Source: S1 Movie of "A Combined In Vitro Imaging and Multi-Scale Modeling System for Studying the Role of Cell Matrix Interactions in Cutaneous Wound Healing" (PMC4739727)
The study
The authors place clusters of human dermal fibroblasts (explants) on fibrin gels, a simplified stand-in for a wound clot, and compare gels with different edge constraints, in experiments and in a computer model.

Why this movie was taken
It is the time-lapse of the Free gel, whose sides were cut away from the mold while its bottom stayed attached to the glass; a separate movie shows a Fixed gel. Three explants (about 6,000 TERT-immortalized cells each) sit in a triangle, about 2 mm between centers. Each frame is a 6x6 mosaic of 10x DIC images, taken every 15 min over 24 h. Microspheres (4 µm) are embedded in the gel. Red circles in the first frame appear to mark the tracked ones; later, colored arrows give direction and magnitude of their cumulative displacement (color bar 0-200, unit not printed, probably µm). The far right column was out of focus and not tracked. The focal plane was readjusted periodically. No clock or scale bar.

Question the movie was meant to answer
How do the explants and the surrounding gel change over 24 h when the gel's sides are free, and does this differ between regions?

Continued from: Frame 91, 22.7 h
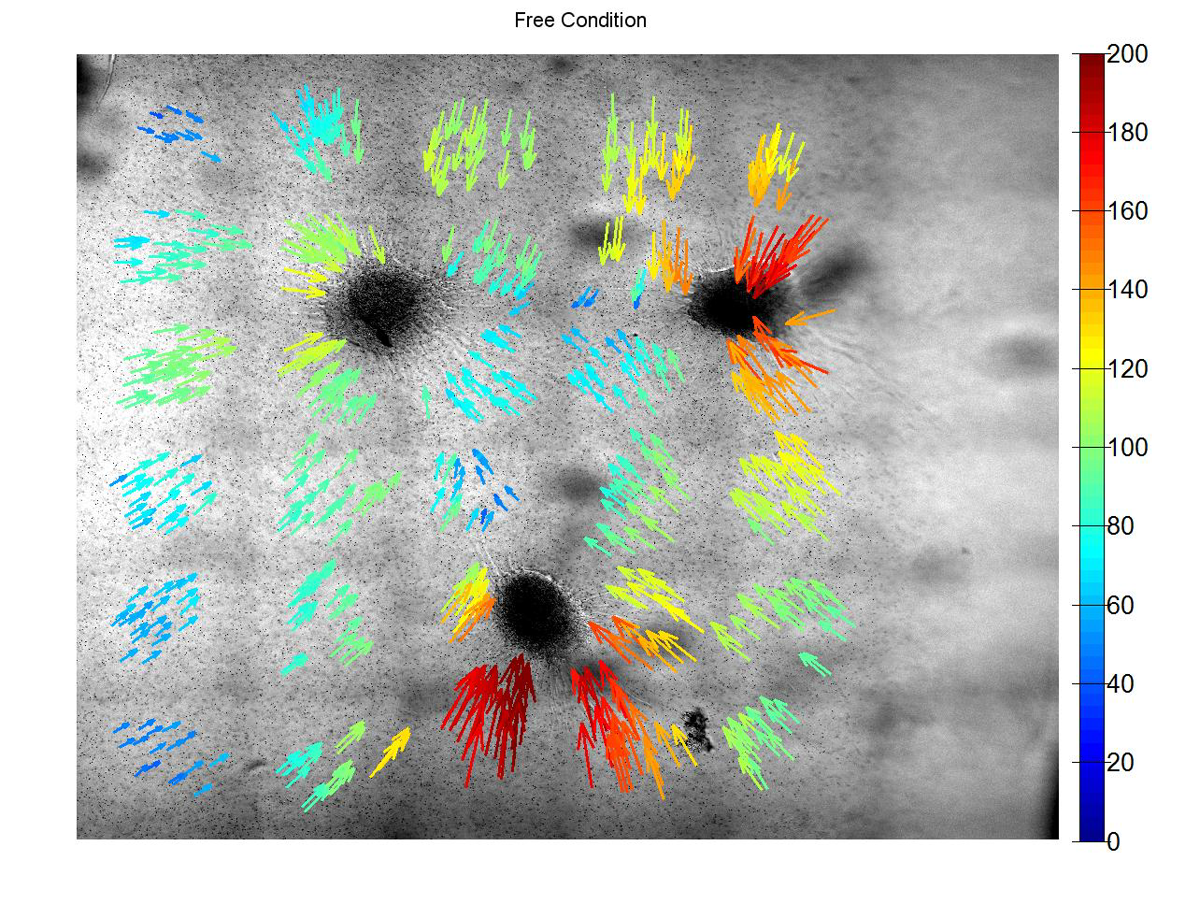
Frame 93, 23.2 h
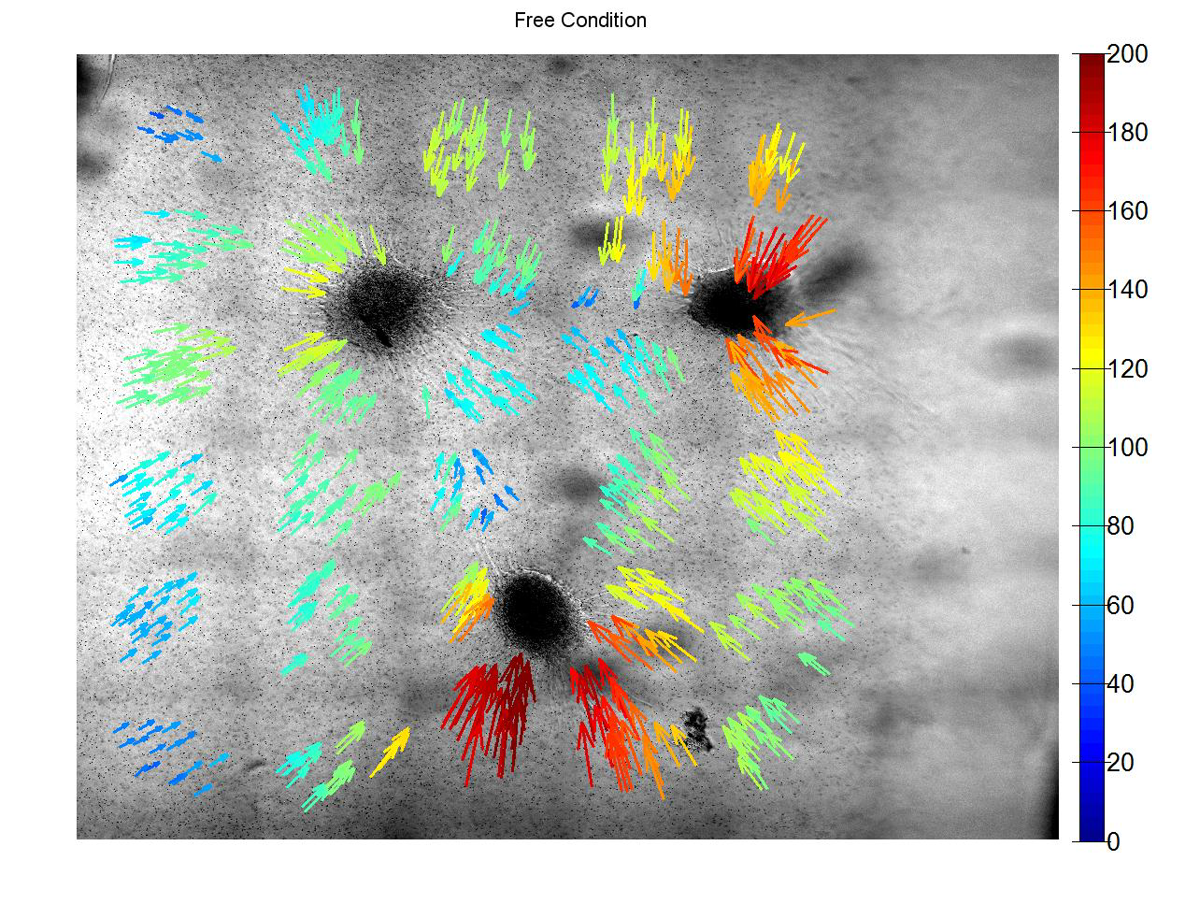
The fibroblasts hold their tension and add little to the inward motion over this half hour. Beads below the lowest explant gain only one to three units, to about 178-197 on the scale, and those near the other two change no more than about one or two. That small step is what the slow pace since 19.7 h predicts, so it is not a new arrest. No region recoils and directions hold, so the pull is still being borne by the fibrin.

The upper-left explant's fringe stays radial without visible lengthening. It appears longest toward the triangle, although arrows hide part of its outer rim. Beads on that inner side have moved only about 65-85, against about 91-121 on the outer side, so fringe length does not simply follow how much fibrin has been hauled in. That weakens the gathered-bead explanation and fits cells or protrusions extending along fibrin tensed between explants, as cells on fibrin orient toward neighbors in other work (PMC2711623). Stretched fibrin remains possible, and single cells are unresolved.

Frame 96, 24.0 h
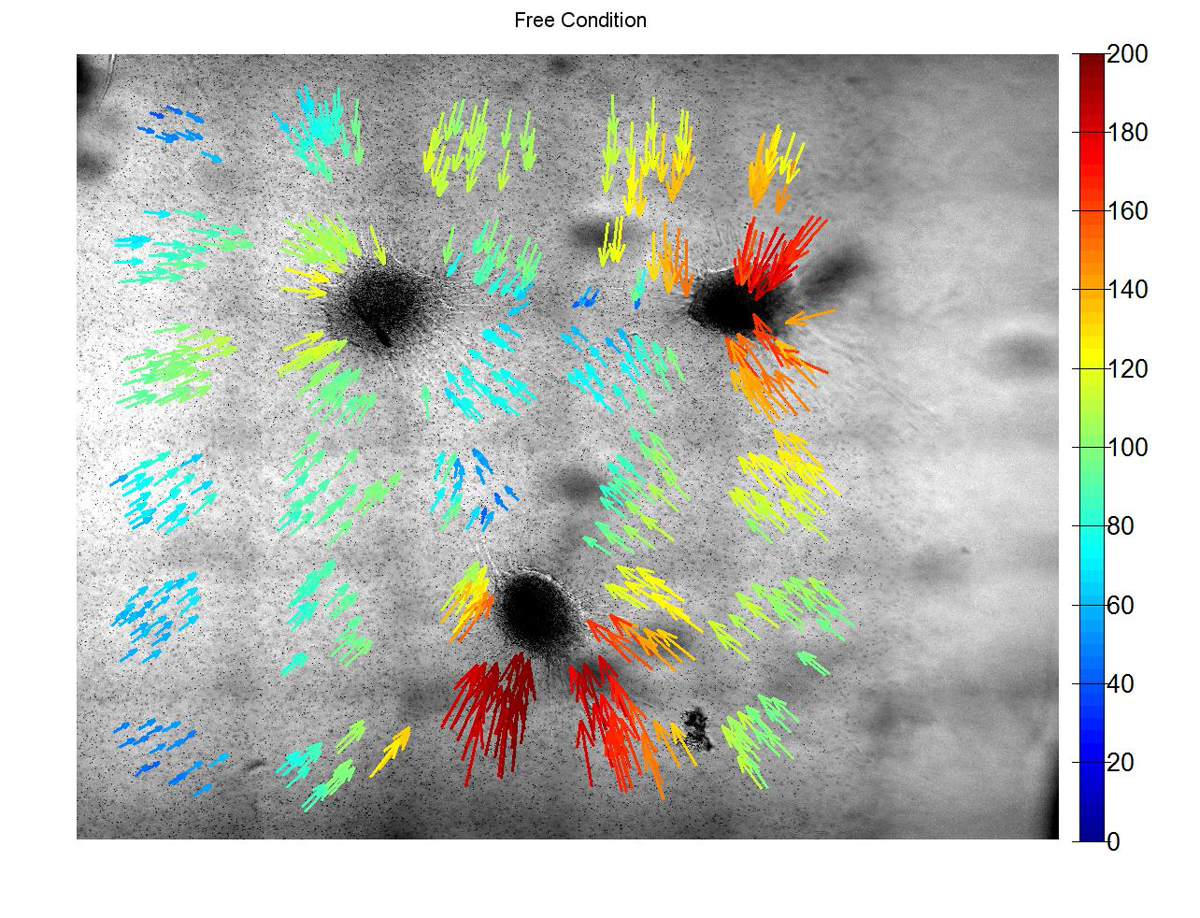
The fibroblasts end the day still holding the fibrin under tension, and whether they still draw it in depends on the region. Over 45 minutes, beads around the lowest explant gain about 3 units, to about 180-198 on the scale below it, still near 3-4 per hour, while those beside the upper two gain only about one. No region recoils, which fits traction nearly balanced by stiffened or compacted fibrin and the glass-held base, though weakening traction remains possible.

The final pattern is regional: outer fibrin beside the lowest and upper-right explants has traveled farthest, the upper-left explant's outer flank reached about 91-121, and much of the interior stayed below about 90. Small interior motion reflects opposing pulls, not idle cells. The lowest explant's lower rim has withdrawn about 170 µm since the start, close to the travel of the beads beneath it, so much of that fibrin was towed by the compacting explant itself.

Radial strands leave all three explants, including the lowest one's outer, lower rim. They are probably emerging cells or protrusions, but could be tensed fibrin; no resolvable cellular bridge joins the explants. Whether free sides caused these differences needs the Fixed gel.

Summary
Dermal fibroblasts probably grip fibrin through integrins and pull with actomyosin, while the gel's stiffness and attachment to the glass oppose them. At 0 h the explants were compact and cobbled, and 15 minutes later there was almost no bead motion. By 1.3 h fibrin was moving inward, and by 3.3 h the explants had compacted and smoothed before any resolvable cell spreading.

Pulling continued without visible recoil but slowed in steps. Near the strongest explants it ran at about 14-18 units per hour until 4-5 h, about 6-10 until roughly 13 h, and only 2-4 in the last hours. The largest displacements rose from about 70 on the scale at 4.0 h to 120-130 at 10.6 h, 165-175 at 16.7 h and about 198 at 24.0 h. Tracking the gel's texture, with 2 mm between explants, gives the same values in micrometers. The slowing could reflect stiffening fibrin, as seen under cells on fibrin in other work (PMC2711623), or weakening traction. Fibrin probably compacted near the explants and was tensed between them.

Radial strands formed first around the upper-left explant, distinct by about 13-17 h, then at the upper-right explant's triangle-facing rim and, by 19.7 h, around the lowest one. They are probably protrusions or emerging cells following aligned fibrin, but neither individual fibers nor single cells could be resolved.

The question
The movie answers this partly. Over 24 h the explants compacted, drew surrounding fibrin inward and acquired fibrous rims, and the gel's response clearly differed by region. At 24.0 h fibrin below the lowest explant had moved about 180-198 and that above the upper-right one 141-187, against 91-121 outside the upper-left explant. Much of the interior stayed below 90, and the far upper-left and lower-left corners moved least, about 50. The frames at 4.0, 10.6 and 16.7 h show this pattern growing.

Low interior motion probably reflects opposing pulls. Displacement alone does not give force, however, and the right side was untracked. The Fixed gel, read the same way, began alike (median about 24 against 25 at 3.3 h) but ended lower (78 against 112; strongest beads about 120-130 against 190-200). That fits free sides letting the gel travel farther. Yet the upper-left corner ended near 50 in both, and the explants differ in shape and placement, so one gel of each kind cannot show that free edges caused the difference.

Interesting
1. The explants themselves travel and change shape with the gel. The lowest one's lower rim withdrew about 170 µm over 24 h, almost as far as the beads beneath it, while its upper rim advanced only about 25 µm. The upper-right one narrowed and its inner rim advanced roughly 30-80 µm into the triangle. Compacting explants may therefore tow fibrin, or shared fibrin may tow whole explants. I am fairly confident of the motion, less of its cause. Pairing explants with single-explant gels, or cutting the fibrin between them, would test it.

2. The upper-left explant has the most conspicuous fringe but the least outer fibrin displacement among the three. Outgrowth and gel hauling may be partly separate, or local gel restraint may favor spreading. Confidence is low with three explants. Labeled actin and nuclei, with traction and local stiffness measurements, would help.

3. Fine radial streaks beyond the upper-right explant's lower outer flank appear by 8.6 h, become steadily more radial until about 17 h and then persist. One follows a row of particles present from the start. They could be tension-aligned fibrin or surface wrinkles; I am fairly confident they are real, less of what they are. Fluorescent fibrinogen with confocal imaging, then myosin inhibition, would test whether they are aligned fibers and need sustained tension.

